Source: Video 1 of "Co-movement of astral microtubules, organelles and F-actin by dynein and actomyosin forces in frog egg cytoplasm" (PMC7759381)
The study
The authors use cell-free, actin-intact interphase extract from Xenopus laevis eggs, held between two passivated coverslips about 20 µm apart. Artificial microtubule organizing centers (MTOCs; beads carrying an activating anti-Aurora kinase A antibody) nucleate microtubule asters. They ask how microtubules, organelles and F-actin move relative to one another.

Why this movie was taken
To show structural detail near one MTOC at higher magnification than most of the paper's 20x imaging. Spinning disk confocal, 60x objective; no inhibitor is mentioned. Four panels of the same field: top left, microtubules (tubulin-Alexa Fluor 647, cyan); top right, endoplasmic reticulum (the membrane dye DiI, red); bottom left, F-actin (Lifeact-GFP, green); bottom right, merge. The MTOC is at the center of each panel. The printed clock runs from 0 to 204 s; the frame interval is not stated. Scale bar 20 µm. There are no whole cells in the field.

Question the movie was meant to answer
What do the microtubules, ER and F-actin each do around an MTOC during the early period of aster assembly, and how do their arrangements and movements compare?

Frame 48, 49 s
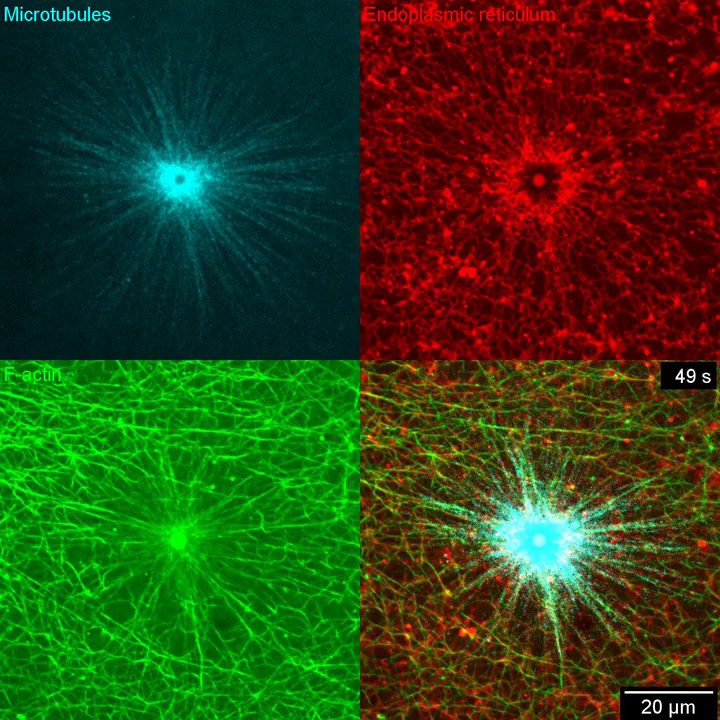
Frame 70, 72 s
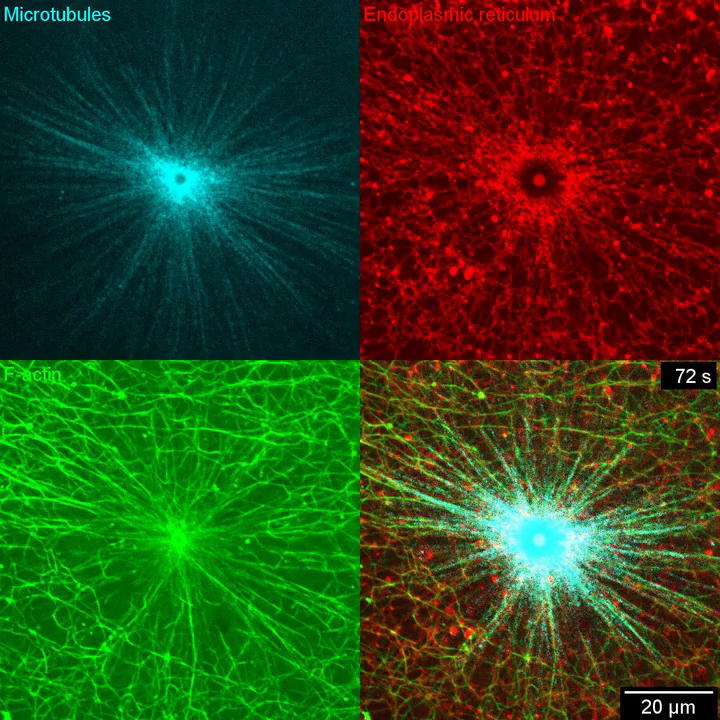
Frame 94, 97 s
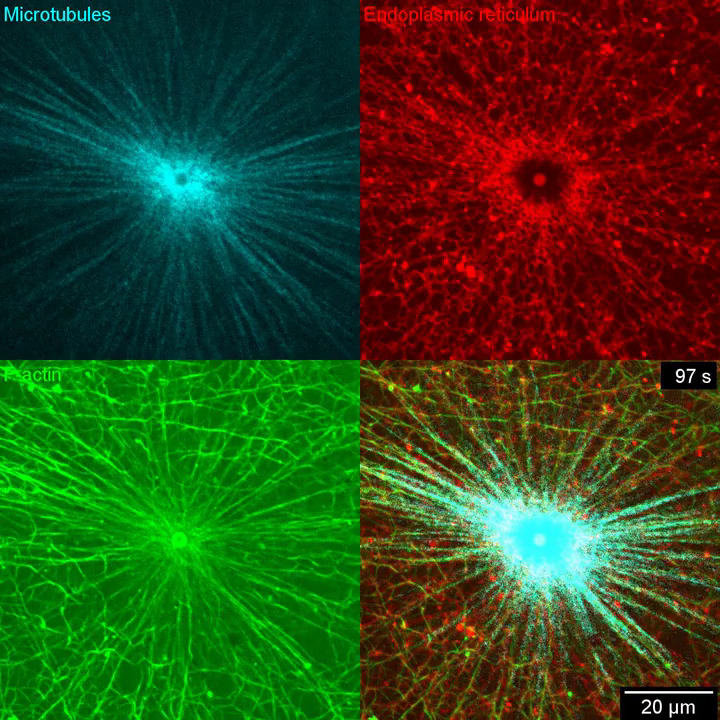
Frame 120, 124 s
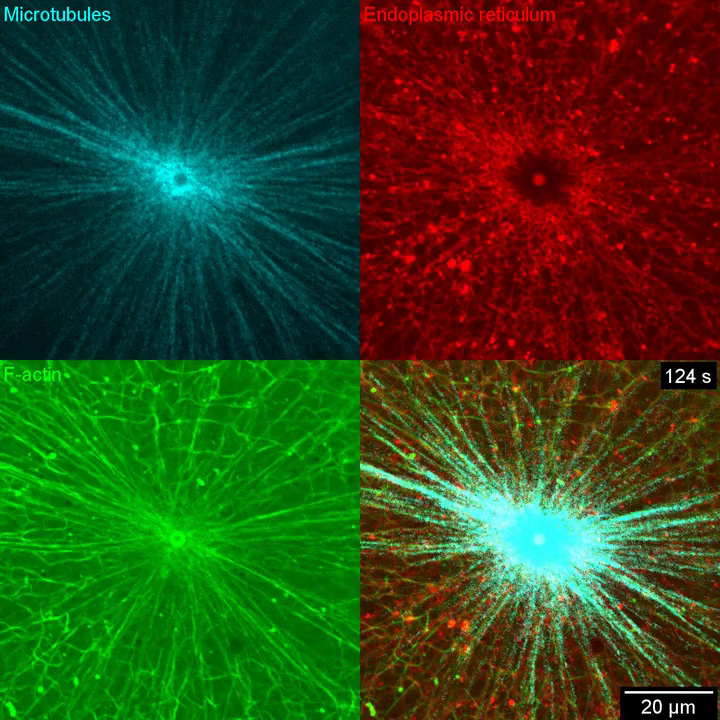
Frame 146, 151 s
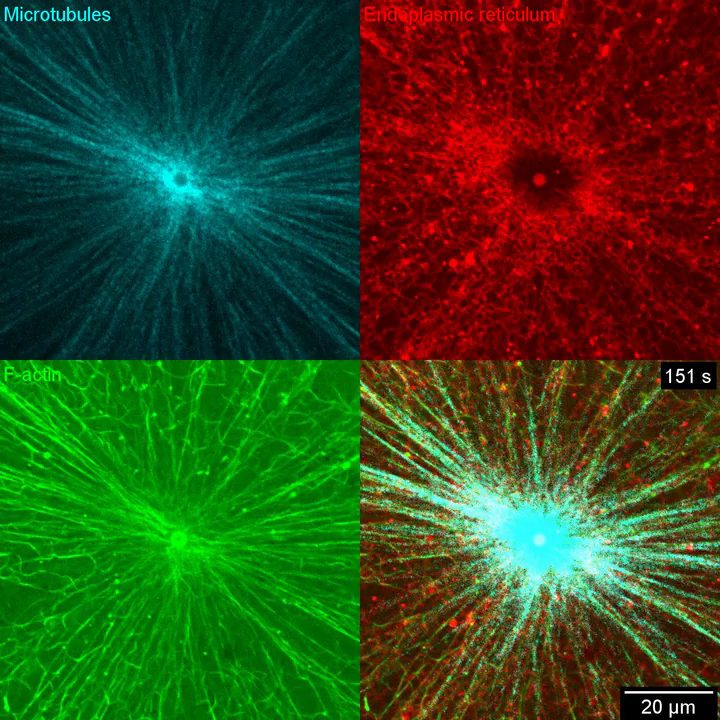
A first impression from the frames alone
Outflow opens a gap in the ER but not in F-actin, which implies new actin assembly near the bead. Within 20 µm, ER and F-actin move away from the bead at nearly the same speed (about 0.05 µm/s). The ER gap widens from about 3 to 8 µm, roughly as outflow predicts. F-actin leaves at the same rate, yet radial Lifeact strands reach the bead in most late frames and no comparable actin hole opens. If both networks were simply carried out, both should be depleted. The likely inference is that actin is replenished near the bead or along microtubules, making the aster center an actin source, while ER has no local source. The notes treat actin mainly as realigned or disassembled, not as renewed.

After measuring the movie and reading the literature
Aster-center actin persists while ER is cleared
Around one bead that grew microtubules in frog egg extract, actin and ER membrane both drifted outward, but actin near the bead became brighter and stayed so while the membrane left a growing hole, which suggests that actin was being renewed or restocked there.

In one aster, grown from a bead in actin-intact frog egg extract, ER and F-actin both move outward, but only ER leaves a hole. This is 1 of 1 aster in the main movie; none of the five other movies opened can test the whole pattern.

What is not established comes first. Local actin assembly is untested: there is no photobleaching and no nucleation inhibitor. The mass balance that I ran does not single out actin, because it gives ER an apparent source that is as large. The ER gap also widens more slowly than ER features move (about 0.02 against 0.03-0.06 µm/s) and stops after 159 s, so ER is partly resupplied or flows more slowly at its edge. The reader's statement that the gap grows as outflow predicts is wrong.

What is seen: the gap grows from 3.0 to 7.5 µm. At 4 µm, ER falls from 164 to 67 while F-actin rises from 137 to 199 by 74 s and then holds near 191. F-actin texture at 3-6 µm moves outward at 0.04-0.055 µm/s after 20 s, with a method that read a synthetic stack correctly. 

Simple artefacts fit poorly. Actin hardly follows tubulin, and equal tubulin goes with different actin. The bead was as bright before its surroundings brightened. At 6-8 µm actin rose while ER still rose, so soluble probe filling the ER's space is not the main cause. However, the added actin signal is mostly smooth, so a soluble share remains possible.

Interpretation: something that flows out yet does not run down is renewed or restocked. The paper's own turnover of about one minute supplies part. Uniform turnover with divergent outflow, though, cannot exceed bulk density; the model gives 0.3-0.7 of bulk within 10 µm, against 1.2-2.0 times starting bulk observed. A center-weighted gain is therefore favored, at about even odds. Assembly, stabilization and capture of short filaments are not separated.

In video 9 F-actin is broadly peaked at the MTOC but falls back late, and no ER hole is seen; video 5 shows no strong actin peak. 

Figure 1-figure supplement 1 plots both behaviors; the passages read do not draw the contrast. Nearest opened work shows outward flux of F-actin from the centrosome region in neurons and actin nucleation by isolated centrosomes. What remains new is the ER-actin contrast in this system. The deciding test is photobleaching actin beside the bead, with and without Arp2/3 or formin inhibitors.

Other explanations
1. Uniform ~1 min turnover alone (turnover value from the source Methods): explains no empty hole, not brightness above bulk; about 0.12 as the whole explanation, though likely part of it. 
2. Capture of short filaments, or supply from other planes, with alignment on microtubules and no extra assembly: not excluded; the positive ER balance makes unseen supply more credible; about 0.2. 
3. Unbound Lifeact filling space left by ER: for, the rise is mostly smooth; against, at 6-8 µm F-actin rises while ER also rises (0-74 s), and at 4 µm F-actin is flat while ER falls 96 to 67; about 0.08. 
4. Tubulin bleed-through or bead glow: band-passed correlation with MT is 0.14-0.20 at 4-7 and 10-15 µm, 0.08-0.17 at 7-10 µm and about 0 at 2-4 µm; equal MT level at 6 µm (151 at 49 s and 148 s) goes with F-actin 159 and 179; bead already 251 at 0 s when the 2.5 µm ring was 147; about 0.06 together. 
5. Inward actomyosin contraction: median motion near the bead was outward in every F-actin window; about 0.03. 
6. Stabilization rather than assembly: fits equally well and is inside the favored explanation.

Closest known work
NEAREST OPENED: PMC6893363 (opened in part): neurons have aster-like F-actin around the centrosome, and photoconversion shows F-actin moving outward. Same: centrosomal F-actin supply with outward flux. Differs: neurons, direct marking, no ER comparison. 
PMC6545563 (opened in part): isolated centrosomes after forced mitotic exit nucleate Arp2/3- and WASH-dependent actin asters. Same: MTOC as actin nucleator. Differs: mammalian centrosome, no outflow or ER. 
PMC7173961 (opened in part): extract actin network with distributed assembly and 1.43/min disassembly. Same: turnover against flow. Differs: inward flow, no aster. 
PMC7759381 (source, opened in part): same movie, co-sliding and turnover. 
PMC4802043 (not opened, abstract): centrosomal Arp2/3 actin in lymphocytes. 
PMC13640693 (opened in part): large-cell flows, not this point. 
LEFT AS NEW: only the ER-versus-actin contrast, and actin above bulk despite outflow, at an artificial MTOC in frog egg extract (1 aster).

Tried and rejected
F-actin-panel bead finding drifted; the ER bead spot was used. Velocities at 2-4 µm without background removal are pulled to zero by the fixed bead for MT and ER; rolling-mean subtraction read 0.002-0.062 for a static synthetic stack, so those speeds were dropped. ER at 3-6 µm after 100 s gave 0.025 and -0.038 and was not used. The first video 9 profile used a wrong bead position, redone in a check. Mass balance: rejected as evidence for an actin-specific source, because ER inside 6 µm also gave 1.3-3.7 per min (inside 10 µm 0.45-0.77) against F-actin 1.0-1.45 (0.53-1.0). MT balance not used: 43% of MT pixels at r 2-4 µm saturated near 49 s.

